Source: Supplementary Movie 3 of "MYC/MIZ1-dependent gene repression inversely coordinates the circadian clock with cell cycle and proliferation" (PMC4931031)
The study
The authors change the level of the transcription factor MYC in cultured human U2OS cells, up with an inducible transgene or down with siRNA, and test whether this affects the circadian clock and cell proliferation.

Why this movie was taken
It belongs to the MYC knockdown experiments. U2OS t-rex cells carry Rev-VNP, a destabilized, nuclear Venus fluorescent protein driven by the mouse Rev-erbα promoter, a clock gene promoter; green brightness reports the activity of that promoter. Cells were synchronized with dexamethasone and imaged live in 96-well plates on an IncuCyte ZOOM. Two panels side by side: left, MYC siRNA; right, negative control siRNA (labels are printed in the last frame shown but not in the first). One image per hour; the printed clock runs from day 0, 0:00 to day 5, 19:00. Each field is 1.58 x 1.18 mm, shown turned on its side; scale bar 300 µm.

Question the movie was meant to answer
Does lowering MYC change how the reporter signal behaves over several days, compared with control siRNA?

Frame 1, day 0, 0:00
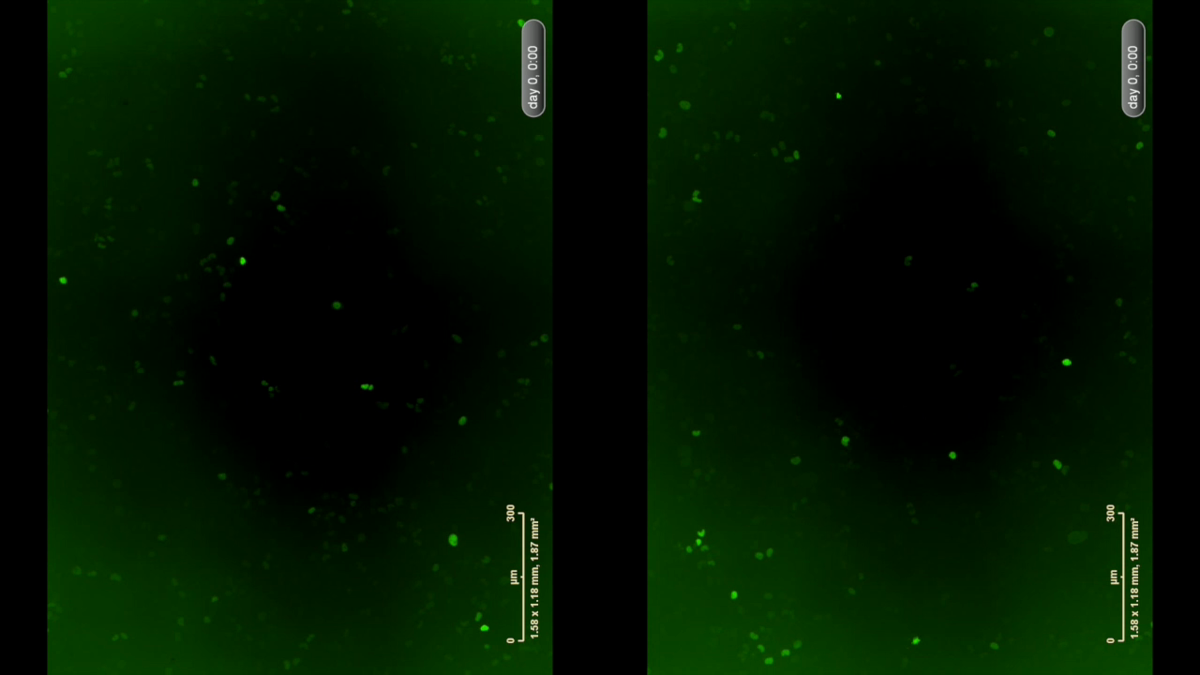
These human osteosarcoma cells each carry their own circadian clock. In its core loop, known from other work, BMAL1–CLOCK binds E-boxes and switches on Per, Cry and Rev-erbα; PER and CRY then shut this activation off, while REV-ERBα represses Bmal1, giving a cycle of roughly a day. Rev-VNP reads one output of that loop: because Venus is held in the nucleus and quickly degraded, nuclear brightness follows recent Rev-erbα promoter activity instead of accumulating. Dexamethasone, acting through the glucocorticoid receptor, aligns the clocks so the population can rise and fall together. MYC also binds E-boxes and drives growth and division, so its knockdown (left) could alter the rhythm, the cell number, or both, relative to control (right).

At the start, reporter output is low in both populations: most visible nuclei are barely above background, and a scattered few are bright. This spread probably reflects uneven transgene expression plus residual differences in clock phase, and some closely paired nuclei may be recent sisters. More faint nuclei are visible in the knockdown field, but cells with little Venus are invisible and the uneven background glow hides others, so this is not a cell count. A single time point cannot yet show phase, synchrony or a MYC effect.

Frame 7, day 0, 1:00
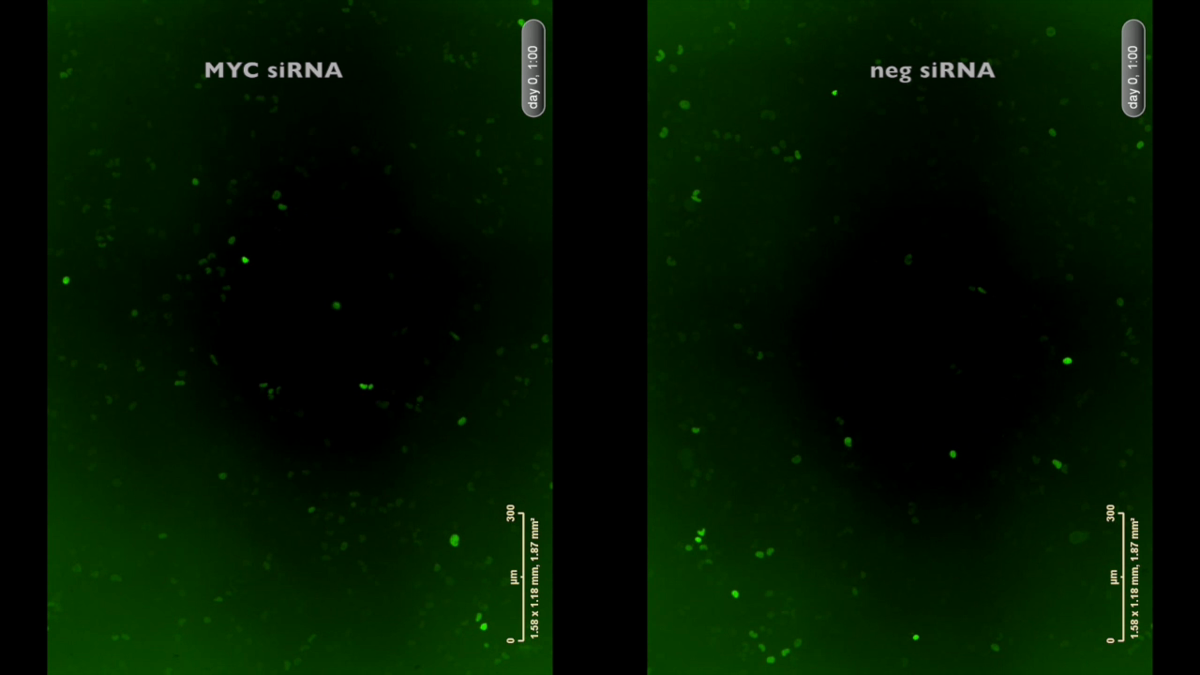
Over this first hour neither population shifts its Rev-erbα reporter output together: the bright nuclei stay bright and the faint ones stay faint, with MYC knocked down or not. That fits a clock cycle of about a day, of which one hour is a small part. New promoter activity must also pass through transcription, translation, Venus folding and decay before nuclear brightness changes. The persistent differences between cells show that the spread is not momentary noise, but cannot separate transgene level from clock phase.

The cells are alive and crawling. Individual nuclei in both fields move up to roughly 10–15 µm in differing directions, so this is cell migration and not a stage shift. In the control, one nucleus near the field centre becomes more elongated and draws away from its dim neighbour, probably as its cell stretches and moves. I see no clear division, and no MYC effect can be read yet.

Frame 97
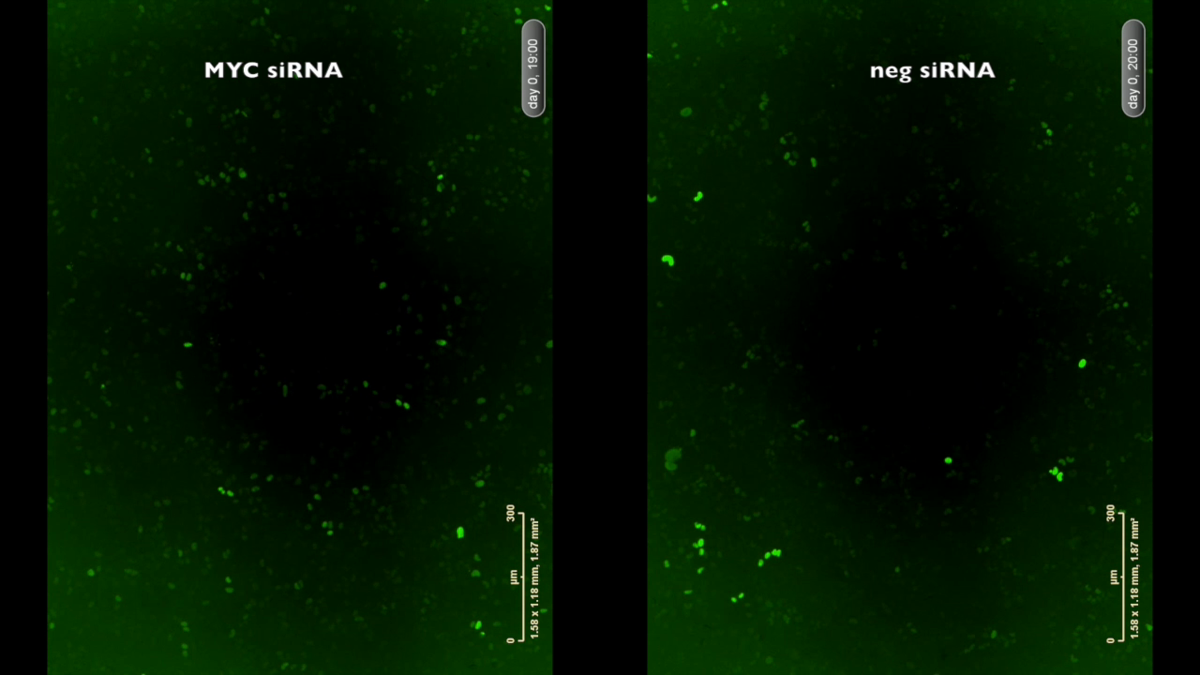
The synchronized clocks have now moved the two populations together. Many nuclei stay visible or brighten slightly over the first 4–7 h and fade to a low around 13–16 h. By 19–20 h numerous faint nuclei have emerged in both fields, more distinctly with MYC knocked down. This fits Rev-erbα promoter output falling, probably under PER–CRY repression, then rising as BMAL1–CLOCK activity returns; fast Venus turnover makes the dip visible. One trough does not establish a rhythm, and the clearer rise after knockdown is not yet a MYC effect: that field showed more faint nuclei from the start, and the panels are now an hour apart.

Control cells are also dividing. A bright pair becomes three nuclei, then four, and a nearby bright single becomes two. The daughters stay bright, and a few other control nuclei hardly dip, so inherited transgene level probably explains much of the spread between cells.

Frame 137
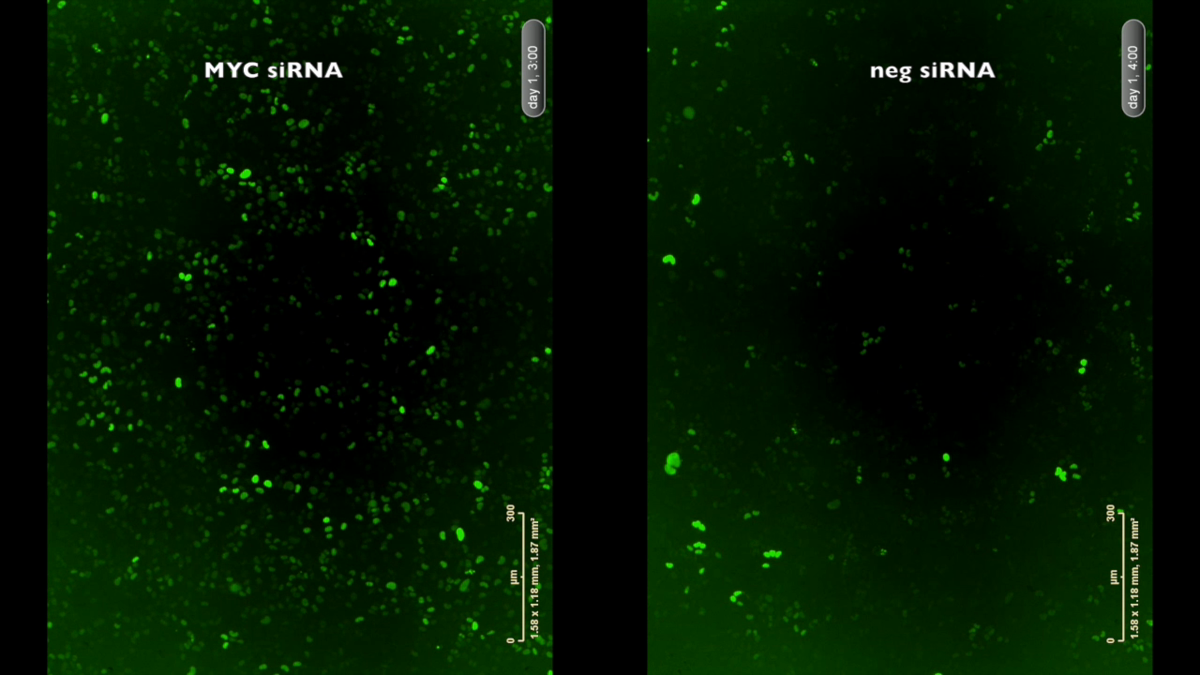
With MYC knocked down, the population drives Rev-erbα promoter output strongly upward. Detectable nuclei go from about 130 at 19 h to 550 at 26–27 h, climbing steadily between about 20 and 25 h. Nuclei already visible at 19 h brighten individually, so newly divided cells cannot account for it; synthesis of Venus must be outpacing its rapid decay. Control cells pass through the same phase with a much smaller crest: detectable nuclei rise from about 75 at 20 h to nearly 190 at 25 h and are already falling at 28 h, while bright outliers persist.

Knockdown therefore goes with a stronger pulse that crests about 2 h later, too large a gap to be explained by timing alone. I would lean toward a MYC effect, though unequal starting signal and a single field per condition limit that. Normal MYC levels possibly restrain BMAL1–CLOCK output: in other work, excess MYC antagonizes MIZ1, which otherwise supports BMAL1, CLOCK and NPAS2 expression (PMC8305799). The same review cites MYC activating REV-ERBα directly through E-boxes, which alone would predict the opposite.

In the control, one bright nucleus becomes an adjacent pair, probably by division.

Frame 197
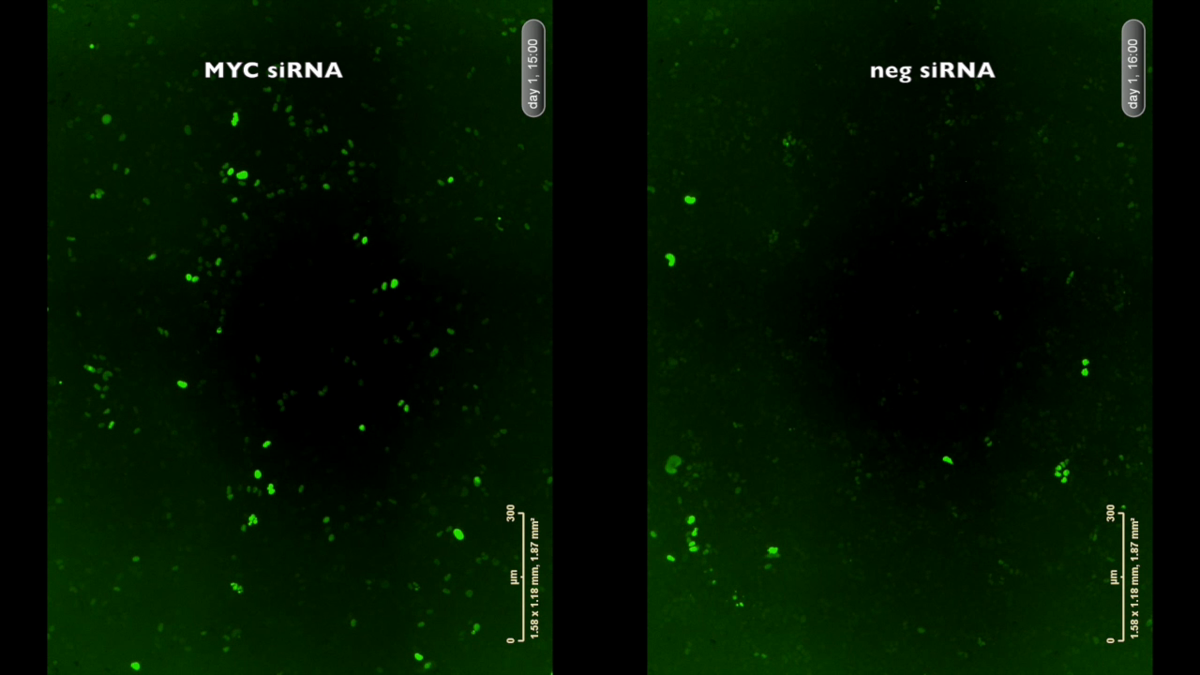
With MYC knocked down, the population switches from high to low Rev-erbα promoter output. Brightness holds near its peak until about 29 h, falls most steeply around 30–34 h, and leaves mainly faint nuclei by 39 h. Many nuclei fade in place while bright neighbours persist, so cell loss or defocus cannot explain the general drop. PER–CRY repression probably returns and halts transcription, while rapid decay clears Venus.

Control cells, already past their weaker crest, keep fading and reach a low around 36–38 h, roughly a day after their first trough. By 40 h only a few more faint nuclei have emerged, while knockdown cells show no upturn yet. The control is thus about 2 h ahead in this fall and low. Because no delayed large control peak appeared, the 27 h gap is mainly one of amplitude, with a small knockdown delay added.

One bright control group grows from about four nuclei to six or more, with single members rounding up first, so division continues there. Another bright control pair breaks into specks between about 32 and 36 h, probably by cell death. New compact bright clusters after knockdown could be dividing cells or fragmenting nuclei.

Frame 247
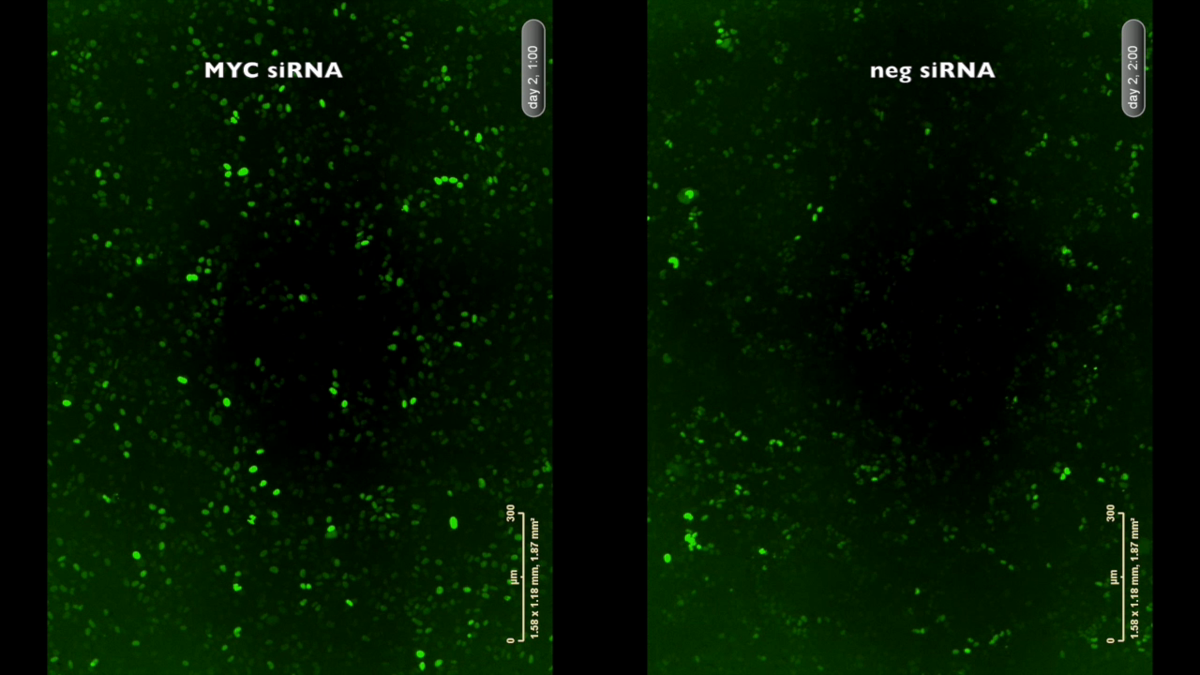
With MYC knocked down, the clocks drive a second coordinated rise in Rev-erbα promoter output. The population is at its low around 39–41 h, re-emerges by 44 h and climbs steadily to 49 h, when about 500 nuclei are detectable. This low comes roughly a day after the 13–16 h trough, so the response is rhythmic and not a one-time dexamethasone pulse. BMAL1–CLOCK is probably regaining activity as PER–CRY declines.

Control cells rise about 2 h earlier, clearly by 42–43 h, and level off near 49–50 h with about 270 detectable nuclei, most of them dimmer. Both features of the first cycle therefore repeat: the knockdown pulse is larger and slightly later. That recurrence supports a real difference between these two populations, though it cannot show that MYC is its cause.

Several bright control nuclei fade against this trend, one group leaving small specks, so cell loss is likely there; phase mismatch or transgene silencing could explain others. After knockdown, one bright nucleus gives way to a row of four within 10 h: too fast for division alone, so neighbours probably brightened or moved in.

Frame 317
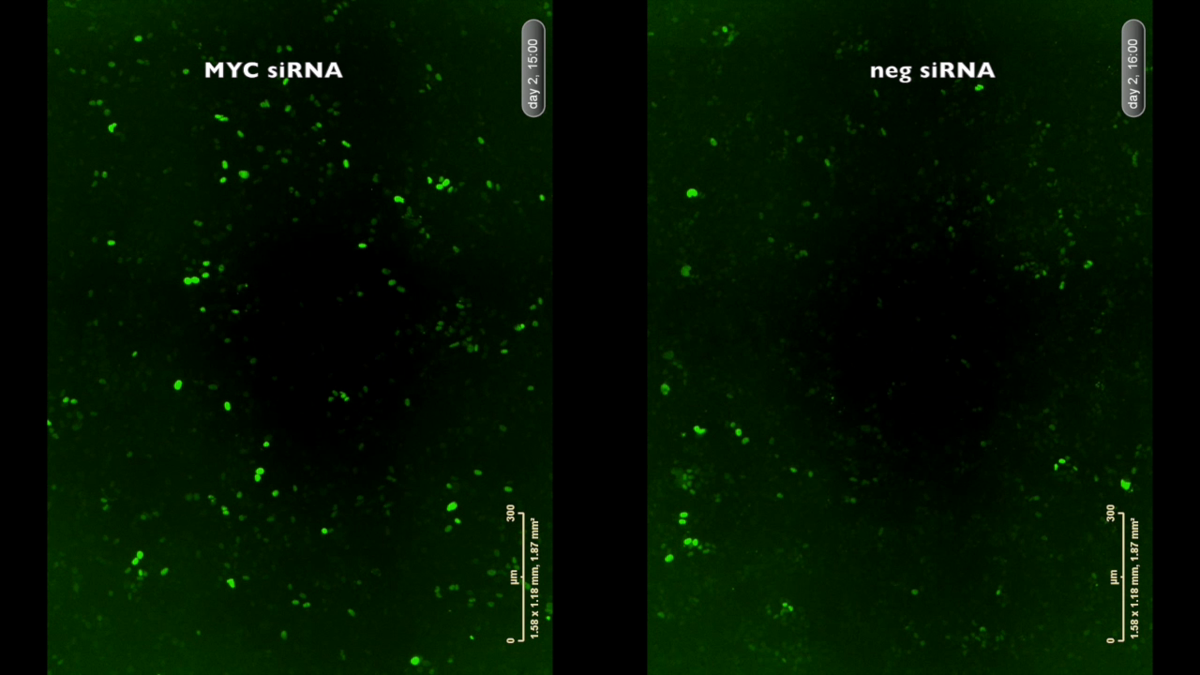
With MYC knocked down, the clocks complete a second coordinated pulse of Rev-erbα promoter output. Brightness crests around 51–52 h, roughly a day after the 27 h peak, falls most steeply around 57 h and keeps fading to 63 h. Most ordinary nuclei dim almost to background while a bright minority persists, as expected if returning PER–CRY repression cuts synthesis, rapid decay removes Venus, and strong transgene expressers stay above detection.

Control cells start this interval at their weaker crest and fade earlier, from about 52 h to a low around 60–63 h; faint nuclei are re-emerging by 64 h, while knockdown cells are only then reaching their low. The knockdown lag of about 2 h seen in the first cycle therefore persists alongside the larger amplitude.

Knockdown cells can probably still divide. Near the field centre, a bright nucleus gives way to a close pair between 53 and 56 h.

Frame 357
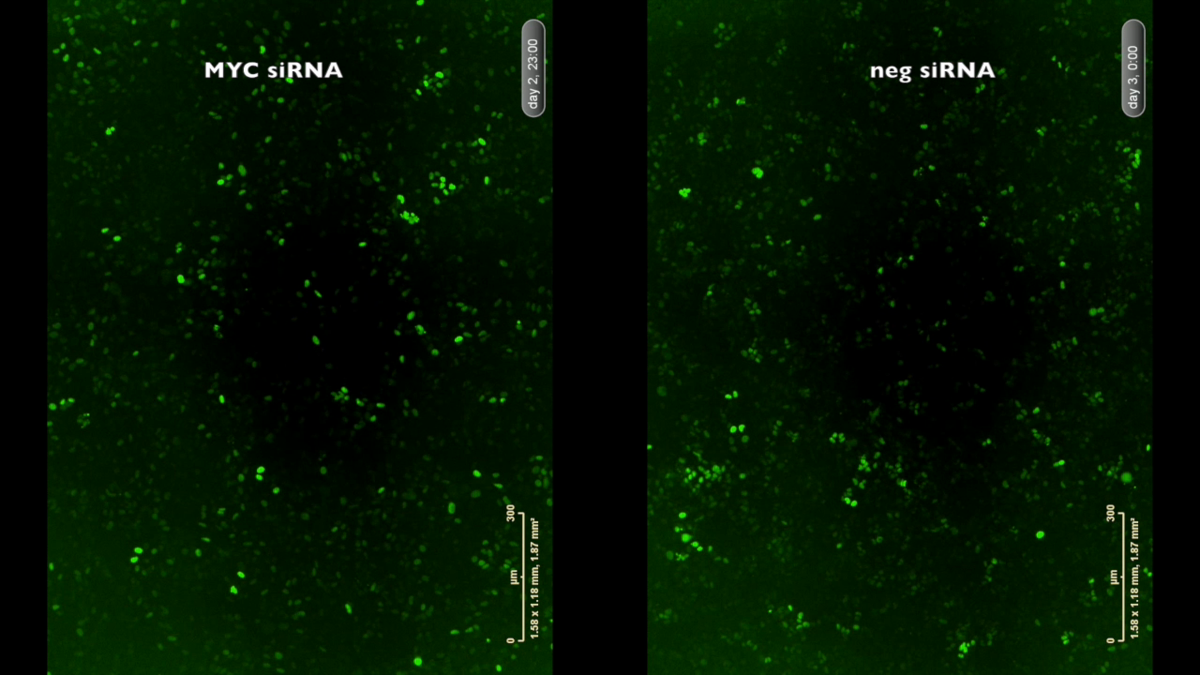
Both populations' clocks now drive a third rise in Rev-erbα promoter output, probably as BMAL1–CLOCK activity returns, so the roughly daily rhythm persists. Control cells rise first: nuclei re-emerge by about 66 h, brighten clearly by 68 h and keep climbing to 72 h. Knockdown cells stay low until about 66–67 h and are clearly brighter by 71 h, while several of their bright outliers fade. This strengthens the case for a knockdown lag of a few hours, though it remains a visual estimate.

The amplitude gap I called recurring has narrowed, with control cells now showing hundreds of nuclei. Some of that gain is probably proliferation, since many control nuclei lie in tight, colony-like clusters of small nuclei while knockdown nuclei look larger and more spaced. Fading siRNA or damping could also contribute. One compact bright control nucleus at 68 h becomes a lasting pair by 69 h, probably by division, but such events cannot explain so fast a field-wide rise.

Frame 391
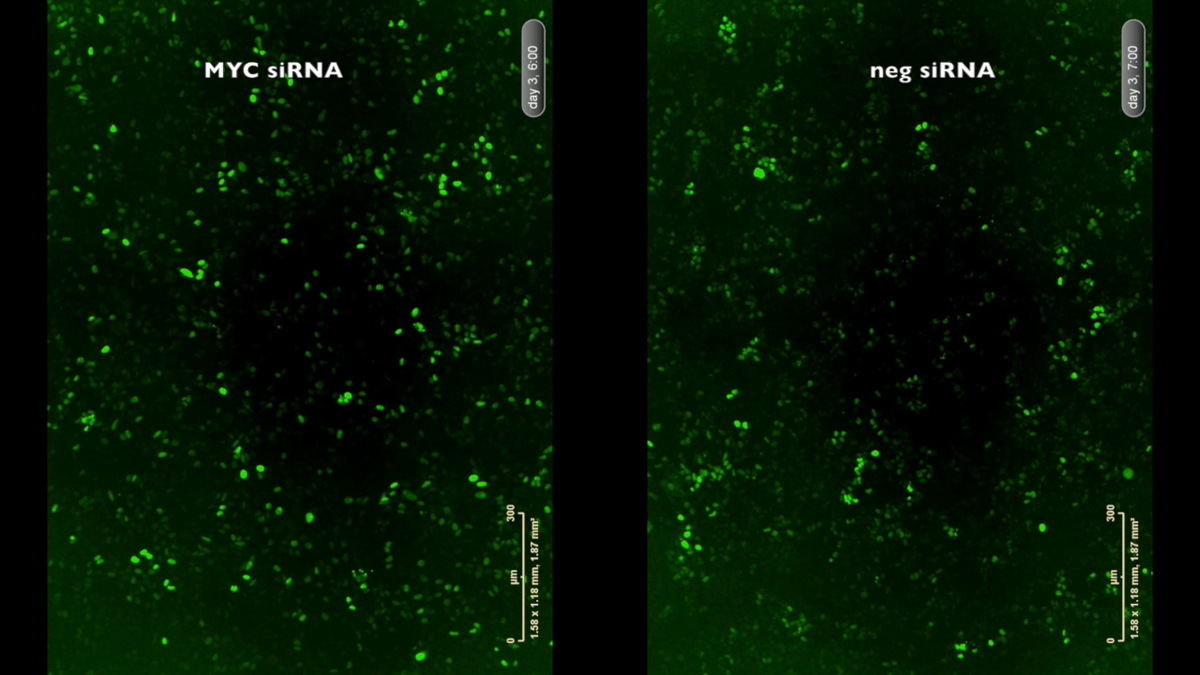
With MYC knocked down, the clocks carry the third pulse of Rev-erbα promoter output to its crest. Signal rises from 71 to about 76 h and stays high at 78 h, about a day after the 51–52 h crest, with BMAL1–CLOCK drive probably near its maximum and PER–CRY repression yet to dominate. Control cells reach their crest at the same time, about 76–78 h, and have barely begun to fade at 79 h. The 2–3 h lag seen at the previous low has closed to an hour or less. The field-wide rise is also nearly equal now, although individual knockdown nuclei remain brighter: about 135 very bright ones against 80 in the control. More control cells, each dimmer, probably make up the total.

Individual knockdown cells run against the population. One compact bright cluster fades and breaks up, and another bright nucleus turns ragged by 74 h and is lost, perhaps through cell death. One bright object becomes spindle-shaped at 73–77 h with bright beads at its tips, then more compact again, suggesting that Venus filled a stressed cell's cytoplasm; I see no division.

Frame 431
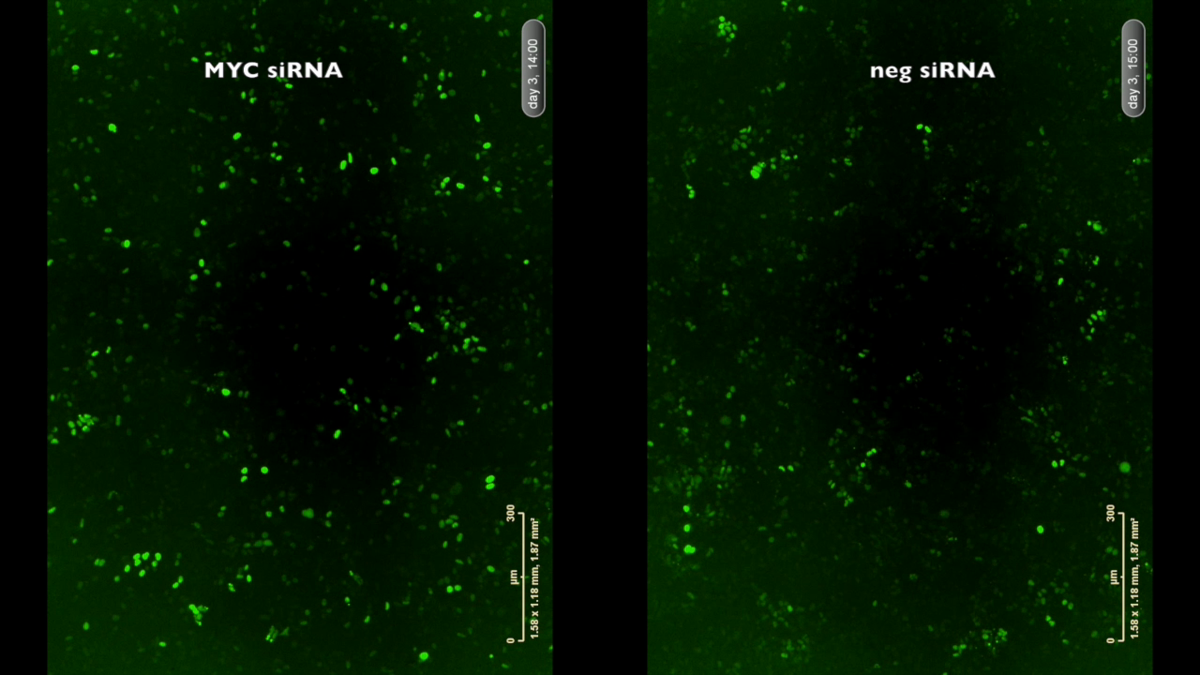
With MYC knocked down, the population turns from its third crest into decline. Rev-erbα promoter output stays high to about 80 h, then hundreds of nuclei dim progressively from 82 to 86 h. Many nuclei around the field centre fade almost in place while bright neighbours persist, so transcription is probably being shut off again by PER–CRY while Venus decays. Control cells fall alongside them: both populations decline most steeply around 82 h and have lost about half of their rise by 83 h. I see no knockdown lag in this fall, although knockdown nuclei stay visible longer because more of them start bright.

Both fields retain bright outliers, some in tight control clusters, consistent with strong transgene expression inherited within colonies. In the knockdown, the formerly spindle-shaped bright cell disappears between 79 and 80 h without leaving a new pair, so it probably died or detached. A compact bright group becomes several smaller, dimmer nuclei by 82 h, through division, dispersal or death.

